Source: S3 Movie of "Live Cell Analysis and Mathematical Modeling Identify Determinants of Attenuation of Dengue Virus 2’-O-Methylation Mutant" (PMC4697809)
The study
The authors combine live imaging of a fluorescent reporter dengue virus (DENV) with mathematical modelling to study virus replication and spread, and the interferon response, in human A549 cells, which can make and respond to interferon. They use wildtype virus and a mutant (NS5 E217A) defective in 2'-O-methylation of the viral RNA.

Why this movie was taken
It is the wildtype half of a pair; a separate movie shows the mutant. Naïve A549 cells (no interferon-response reporter, so no green channel) were infected with wildtype DENV-faR at a low dose (MOI 0.2 TCID50/cell) for 1 h and washed. Grey is brightfield. Red is the far-red protein TurboFP635 (faR), made from the viral genome and used as a marker of infected cells; it is fused to a short piece of capsid protein containing a nuclear localization sequence. Single panel, one frame every 30 min; the printed clock (h p.i., hours post infection) runs from 2 to 74 h. The caption says recording ran to 72 h p.i. Scale not given.

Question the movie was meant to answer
Does red reporter signal appear in this culture, and if so when, in which cells, and how does it change over time?

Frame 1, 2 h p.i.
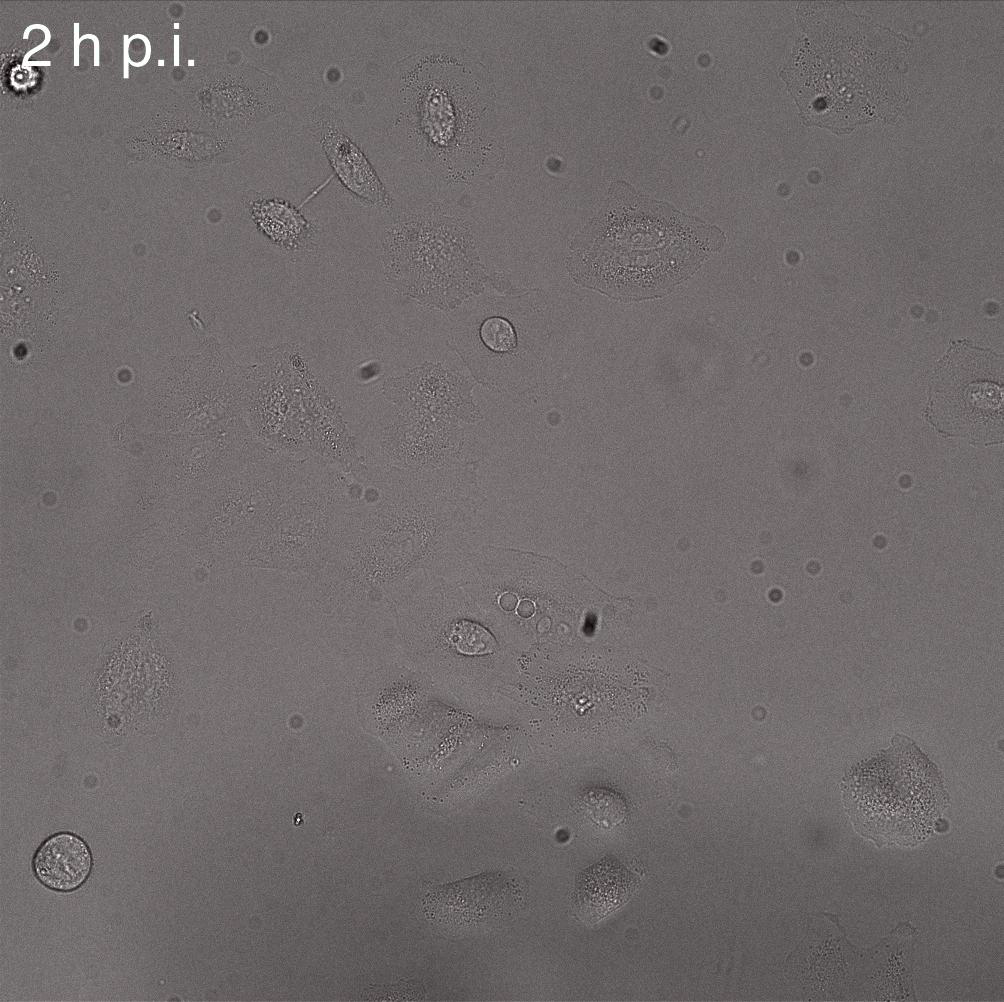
The A549 cells here are human lung epithelial cells that can both support dengue virus and fight it. From other work, the virus enters by endocytosis, fuses from acidified endosomes and releases a positive-strand RNA that is translated at the ER. Viral proteins then build membrane-bound replication sites, and the copied genomes feed more translation and new virions. Because TurboFP635 is encoded in that genome, its signal should report accumulated viral translation, and its localization sequence should concentrate it in nuclei. Infected cells can sense viral RNA and secrete interferon, which induces antiviral genes in themselves and their neighbours. Wildtype NS5 methylates the RNA cap, helping the RNA pass as the cell's own. The movie tests whether and where infection becomes productive despite this response, though only virus is labelled.

At 2 h no cell shows reporter signal, as expected if incoming genomes are still too few to make detectable protein; at this dose, roughly one cell in five should be infected initially. The culture is sparse and looks healthy: most cells are flat and well spread, one isolated cell is rounded, perhaps for mitosis, and two are joined by a thin bridge, probably left from a recent division. One spread cell contains large vacuoles, too early to blame confidently on virus.

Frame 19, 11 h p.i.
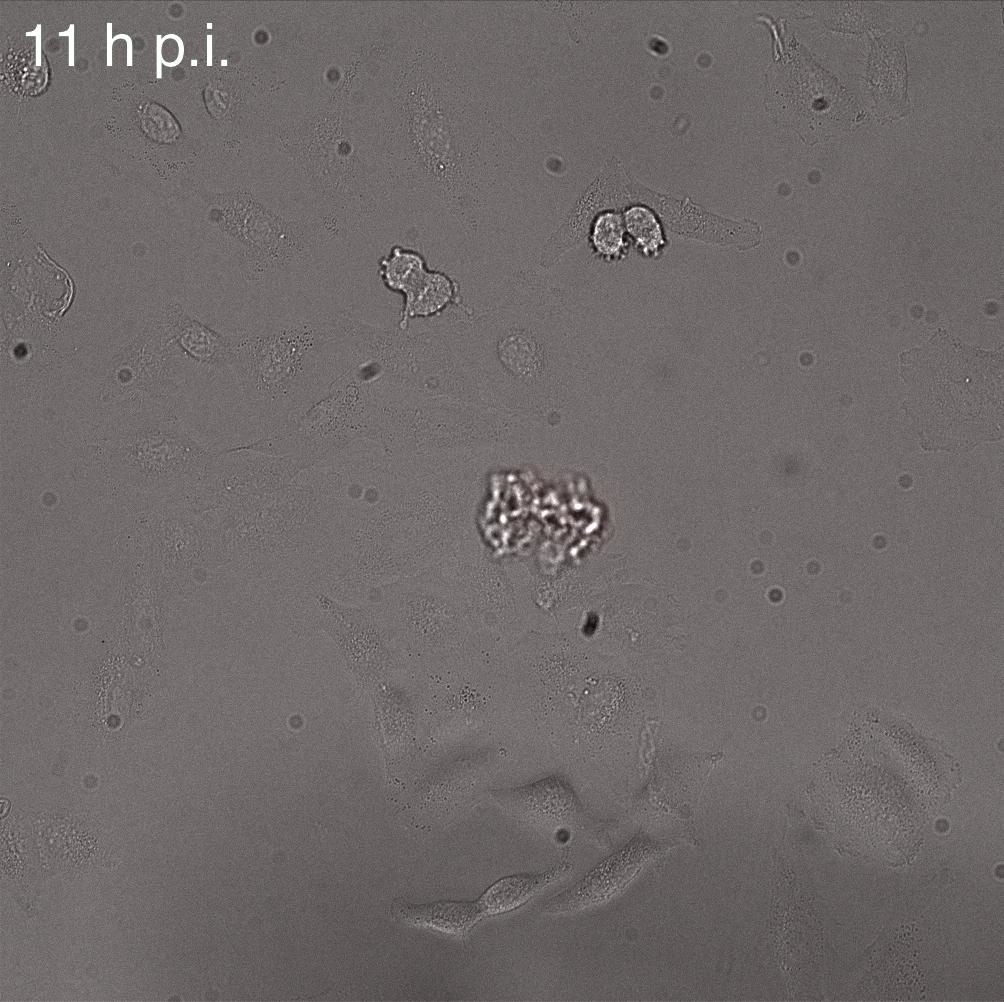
The culture is still in the virus's silent phase. No cell shows TurboFP635 by 11 h, so any genomes that entered have not yet yielded detectable reporter protein. From other work, dengue spends these hours on first-round translation, building replication sites and copying RNA, and the fluorophore must also mature. The ragged, faintly tinted clump is out of focus and probably drifting debris, not an infected cell.

Meanwhile the A549 cells keep cycling, often passing from rounding to cleavage within about half an hour. One cell rounded up by 8 h with a midline band, probably its metaphase plate, and its daughters were respreading by 9 h. Another, round at 9 h, had one flat and one round daughter at 10 h; both soon spread, and the cell touching them then rounded and split into the blebbing pair seen now. A second pair is in or just past cytokinesis, and two more bridged pairs appeared at 10 h. The earlier bridged pair has spread apart and the isolated round cell has given way to flat neighbours, both fitting division. The vacuoles have disappeared, arguing against lasting viral damage. Ongoing division shows no culture-wide growth arrest, but not which cells are infected or sensing virus.

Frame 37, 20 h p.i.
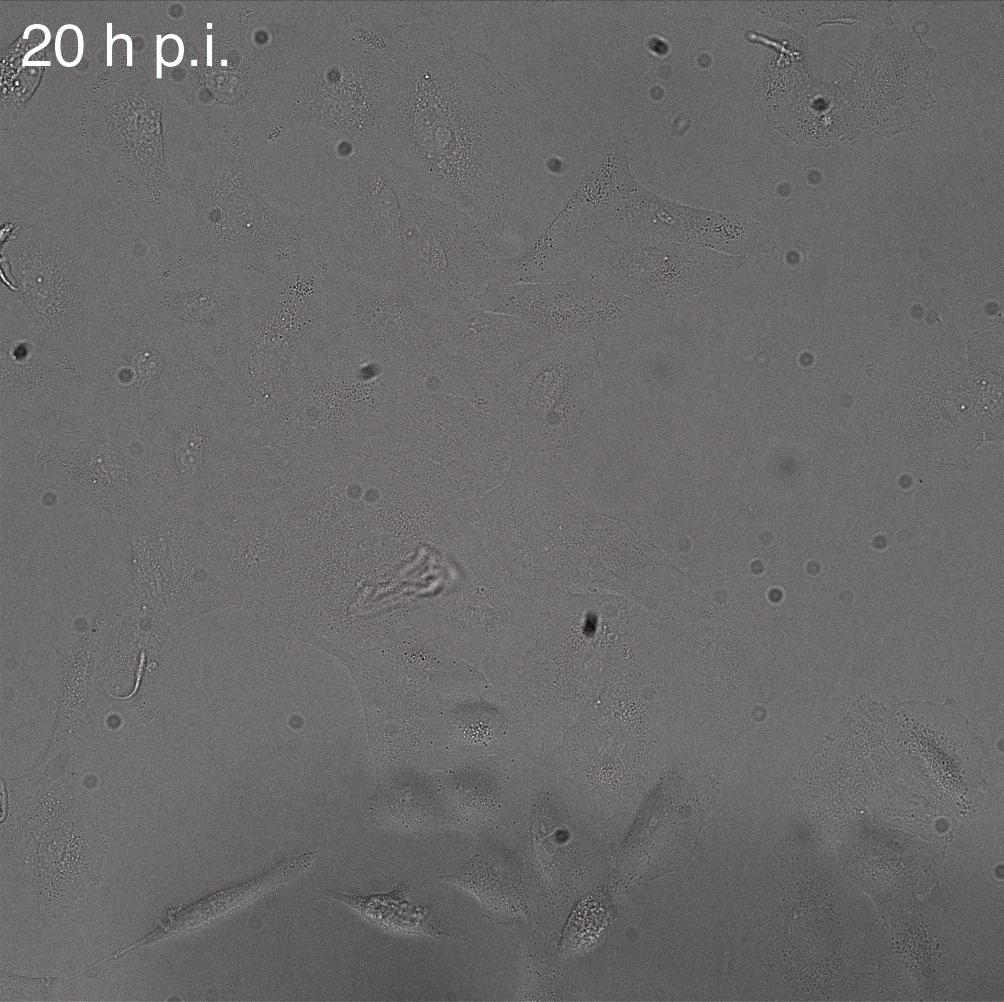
The infection is still below the reporter's detection threshold: at 20 h no nucleus or cytoplasm shows TurboFP635 above background. The warm tint shared by the whole field is not virus signal; it has faded in this frame, when dim reporter might be missed, but at 19 h, with full tint, the cells were just as blank. In other work, dengue protein often becomes detectable around the end of the first day, so genomes may already be replicating in some cells, with the reporter still accumulating and maturing. Silence could equally mean that few cells here were infected, or that early interferon is holding replication down; without an interferon reporter, these cannot be separated.

The A549 cells remain vigorous. Both dividing pairs had flattened by 12 h, and spread cells now occupy their area. Further mitoses followed: one round cell was a bridged daughter pair at 12 h, and another, round at 14 h, was two adjoining daughters half an hour later. A cell at 15 h also rounded only briefly, probably for mitosis too. Elongated cells keep crawling and changing shape. Dark granules in several spread cells are probably vesicles or lipid droplets, not evidence of infection. The clump had drifted away by 13 h, supporting debris.

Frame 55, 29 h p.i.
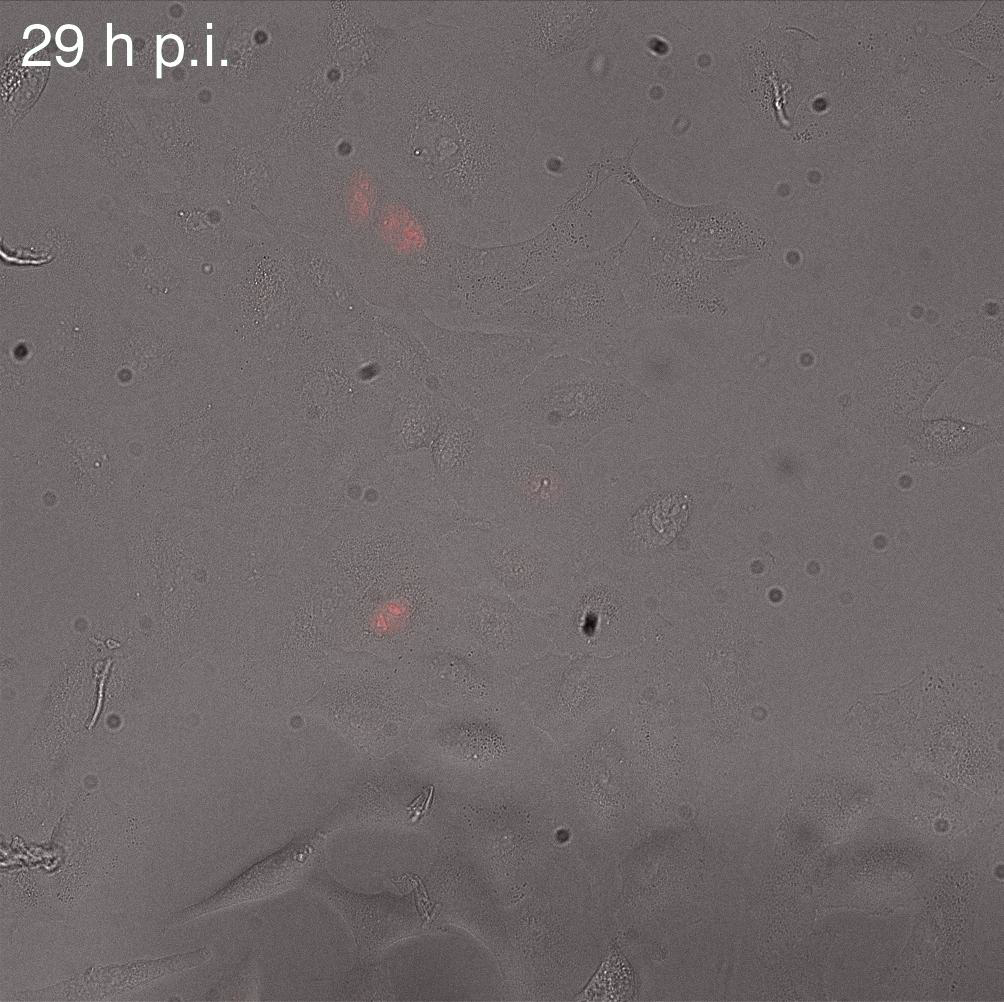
Dengue replication has now become productive in a minority of A549 cells: enough genomes have been made and translated for TurboFP635 to rise above background. The silence at 20 h therefore hid real infections. The reporter was barely detectable by 23 to 24 h in two separate places, then brightened steadily; by 29 h two neighbouring cells and one distant cell are clearly positive, and two more between them are faint. The signal fills nuclei, as its localization sequence predicts, with brighter patches that are probably nucleoli, where dengue capsid collects in other work.

The staggered onset fits first-round infections progressing at different speeds, though the fainter cells could be later infections. The bright neighbours already lay side by side at 20 h, so they could be infected sisters or independent infections.

Positive cells remain flat and spread, without visible damage. Unlabelled cells still divide: two blebbing pairs appeared at 21 h, and others rounded at 26 and 27 h. Interferon protection of the negative cells cannot be judged here.

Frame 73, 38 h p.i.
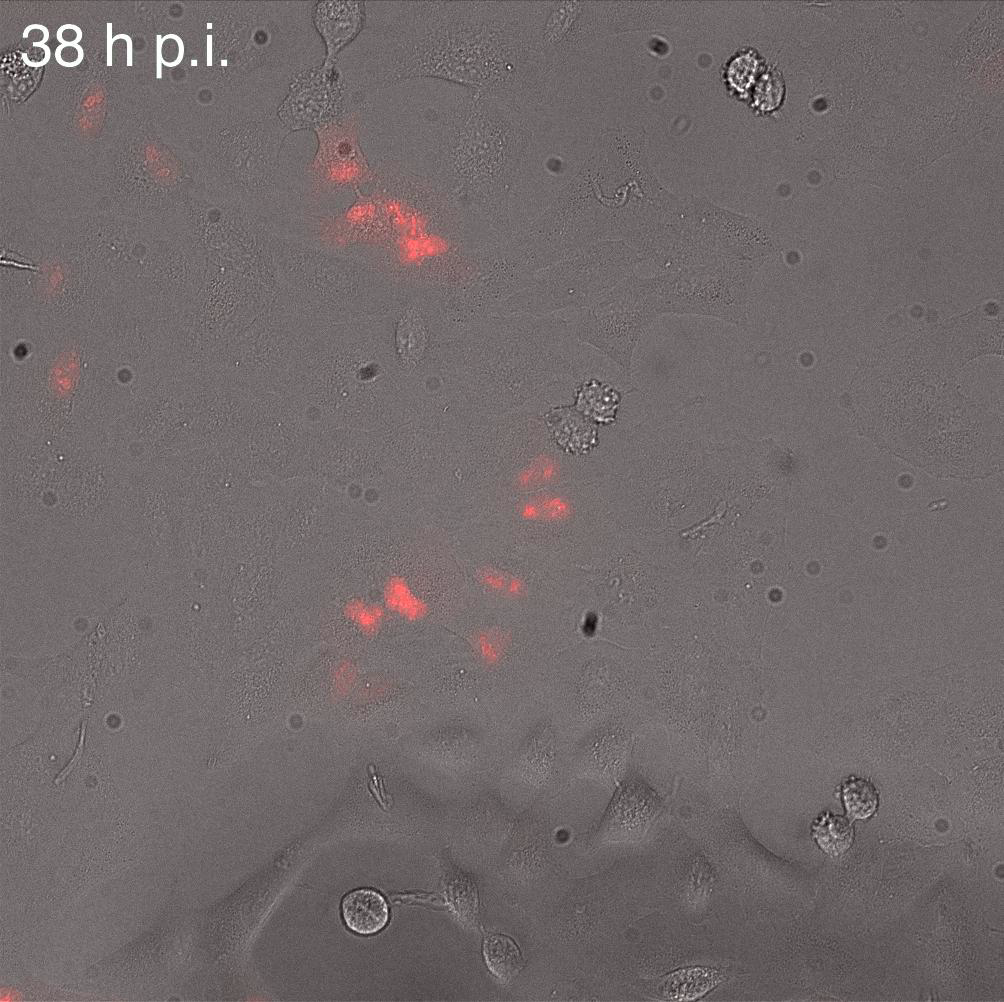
Infected A549 cells are still dividing, so infection is spreading partly by inheritance. Each of the five positive cells at 29 h probably gave rise to two reporter-bearing daughters. In the isolated lower cell, TurboFP635 filled the contracting cell at 32 h, with brighter bars inside it that are probably separating chromosomes; two daughters lay there half an hour later, and their nuclei had refilled by 35 h. The upper neighbours divided one after the other: the first became two bridged daughters at 34 h, the second showed a reporter-bright metaphase plate at 37 h and had cleaved by 38 h. The reporter therefore floods the cell when the nuclear envelope opens, but part stays on the chromosomes, probably through the capsid fragment; dengue capsid binds core histones in other work (PMC3164731). The two fainter cells dimmed and blurred before reappearing as pairs, and a sixth, barely positive cell below them cleaved at 34 h. Daughters brightened despite dilution, suggesting that viral translation continued.

New, dim positive cells also appeared apart from these families, several visible by 35 h. Since the first cells took about 23 h to become detectable, these are probably slow first-round infections, though early spread is possible. Positive cells show no obvious death. Unlabelled pairs are still dividing, so no culture-wide growth arrest is evident.

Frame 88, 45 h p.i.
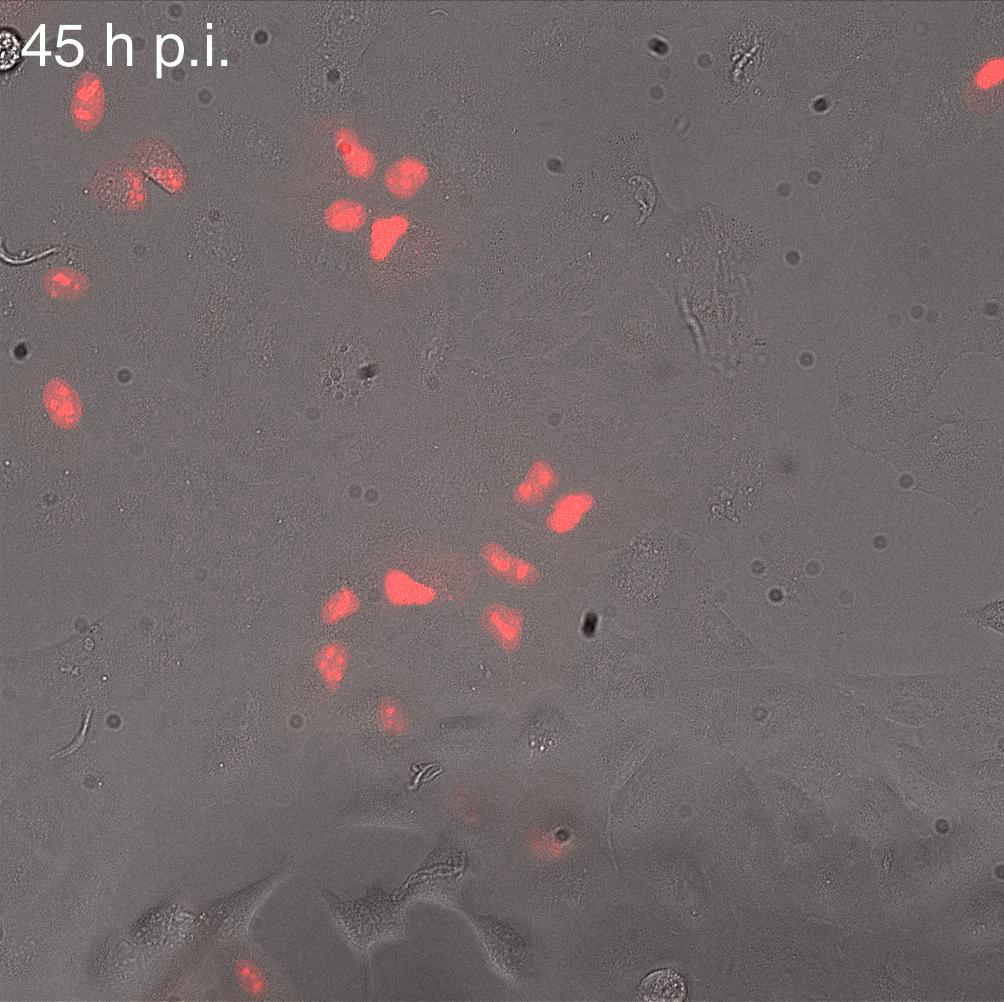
Dengue-infected A549 cells are now in a phase of strong viral protein accumulation, with few new infections becoming visible. TurboFP635 brightens in nearly every established positive nucleus, suggesting that viral translation outpaces dilution and turnover of the reporter. The upper family's blurred signal at 38 h had resolved into four separate nuclei by 43 h, supporting two infected parents each giving two daughters; the reporter was probably re-imported as daughter nuclei reformed. The brightest nuclei look evenly filled only because the display saturates: when signal dipped in every cell at once, most clearly at 39 h, their probable nucleolar patches reappeared.

Inheritance continues: a positive upper-left cell lost its sharp nuclear signal at 44 h and is now two daughters, with reporter still partly cytoplasmic.

A few dim cells emerged near the lower edge, either late first-round or second-round infections. The bright cell at the upper right edge probably crawled in.

Unlabelled cells still divide. One has stayed round since about 40 h, longer than its neighbours' mitoses, perhaps stalled or dying; positive cells show no obvious death.

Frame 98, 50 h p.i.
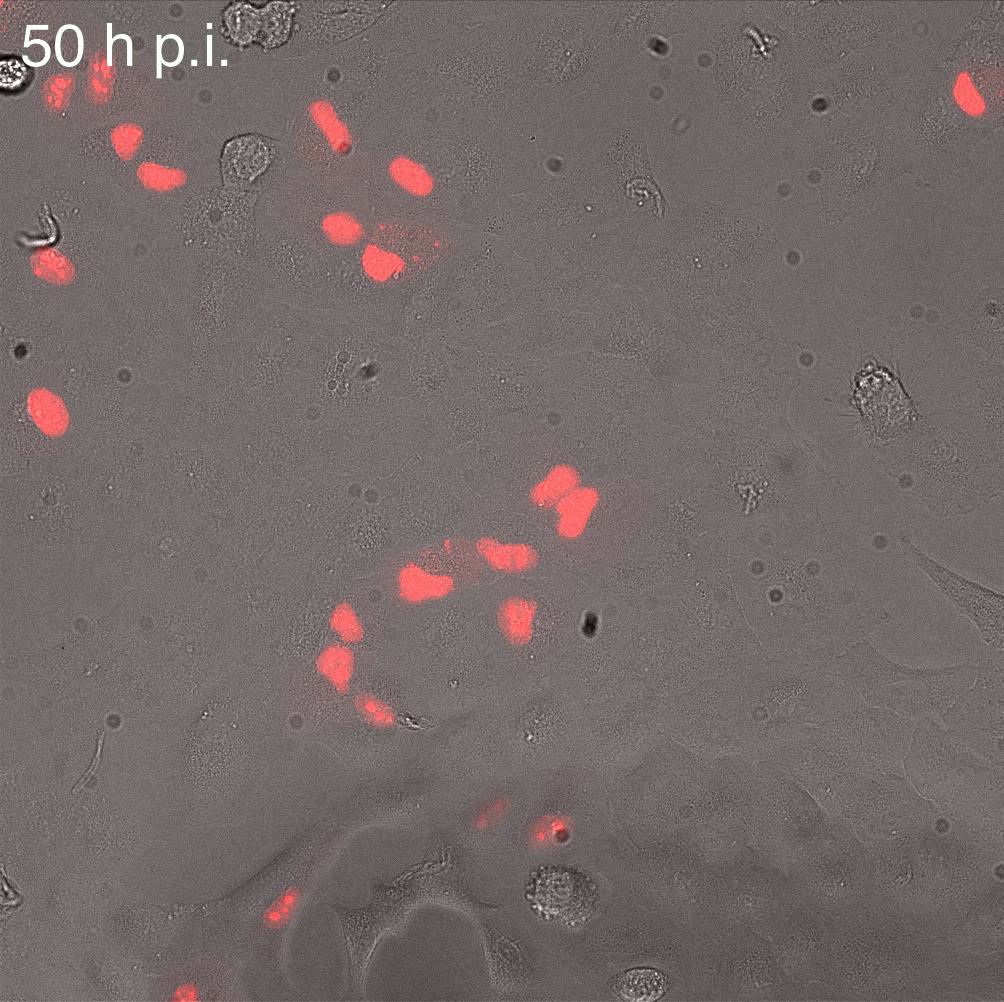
Established dengue infections continue to intensify, while new ones contribute little to the rise in infected cells. Most TurboFP635-positive nuclei brighten, so viral translation still exceeds reporter loss, although display saturation hides both the size of the rise and the patches inside the brightest nuclei. In the upper-left pair, cytoplasmic reporter had cleared into two compact nuclei by 48 h, fitting nuclear re-import after mitosis. Their infected neighbour then divided: it rounded at 47 h with reporter throughout and brightest on a midline plate, cleaved by 48 h, and now has two speckled daughter nuclei.

Two of the brightest cells now have reporter granules in the cytoplasm beside kidney-shaped nuclei. These may be capsid-reporter aggregates or lysosomes; crowded perinuclear ER could be indenting the nuclei, but no ER marker tests this.

Unlabelled cells keep rounding and dividing, some beside bright cells. The lower dim cells brighten, and one more has appeared at the edge, but most negative neighbours stay negative. Limited spread, interferon protection or a second round still below detection would all fit. No positive cell is visibly dying.

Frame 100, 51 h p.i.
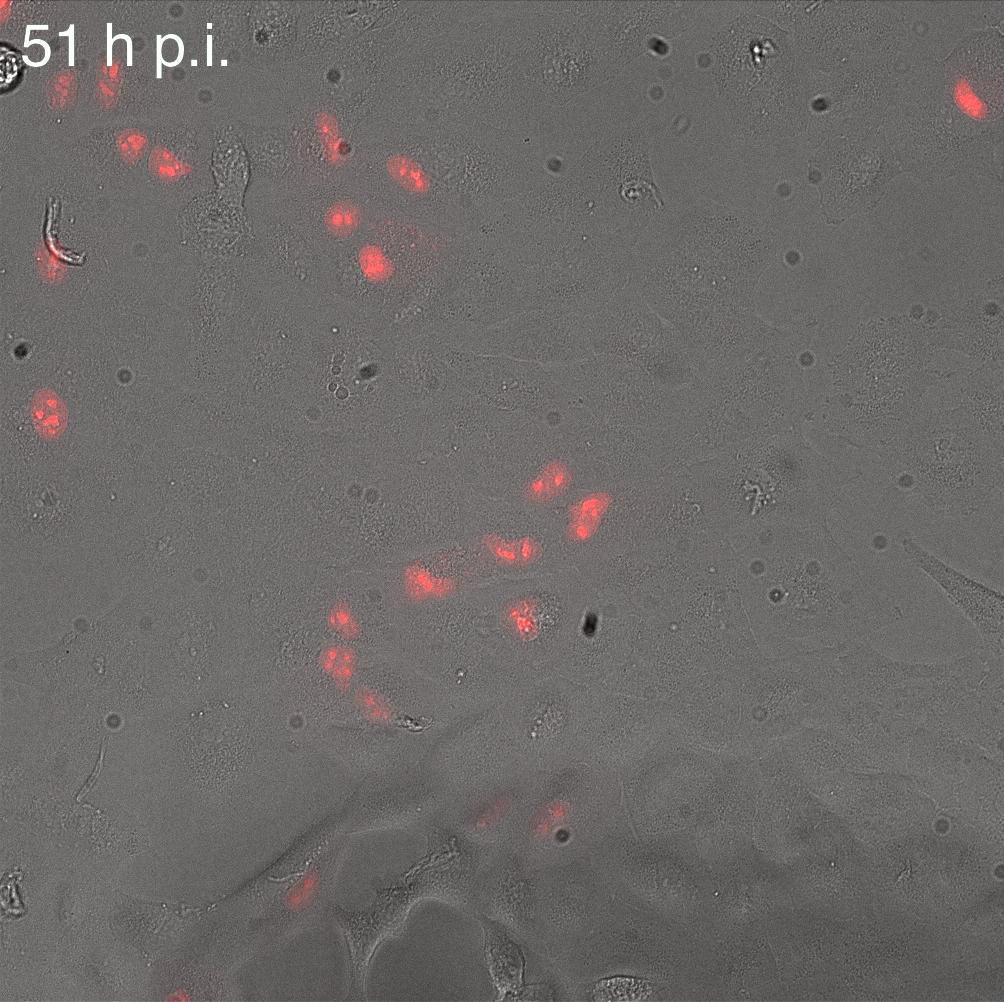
Established dengue infections are probably continuing unchanged. TurboFP635 drops in every positive cell between two consecutive frames, whatever its age or brightness, and the field's background tint fades too, as in earlier brief dips such as that at 39 h. This is almost certainly an illumination or acquisition change rather than viral clearance; reporter turnover or an interferon effect should not strike all cells at once.

The weaker signal shows the reporter's distribution better. Even the most heavily loaded nuclei still contain bright, probably nucleolar patches, so accumulation has not abolished nucleolar concentration. Fainter cytoplasmic granules persist beside two nuclei.

Unlabelled A549 cells are completing division: one round cell became two blebbing daughters and its products are now respreading, while the other dividing pair near the top and rounded cells elsewhere flattened within about half an hour. No new positive cell is evident, but dim new infections could now be missed. No positive cell is clearly dying.

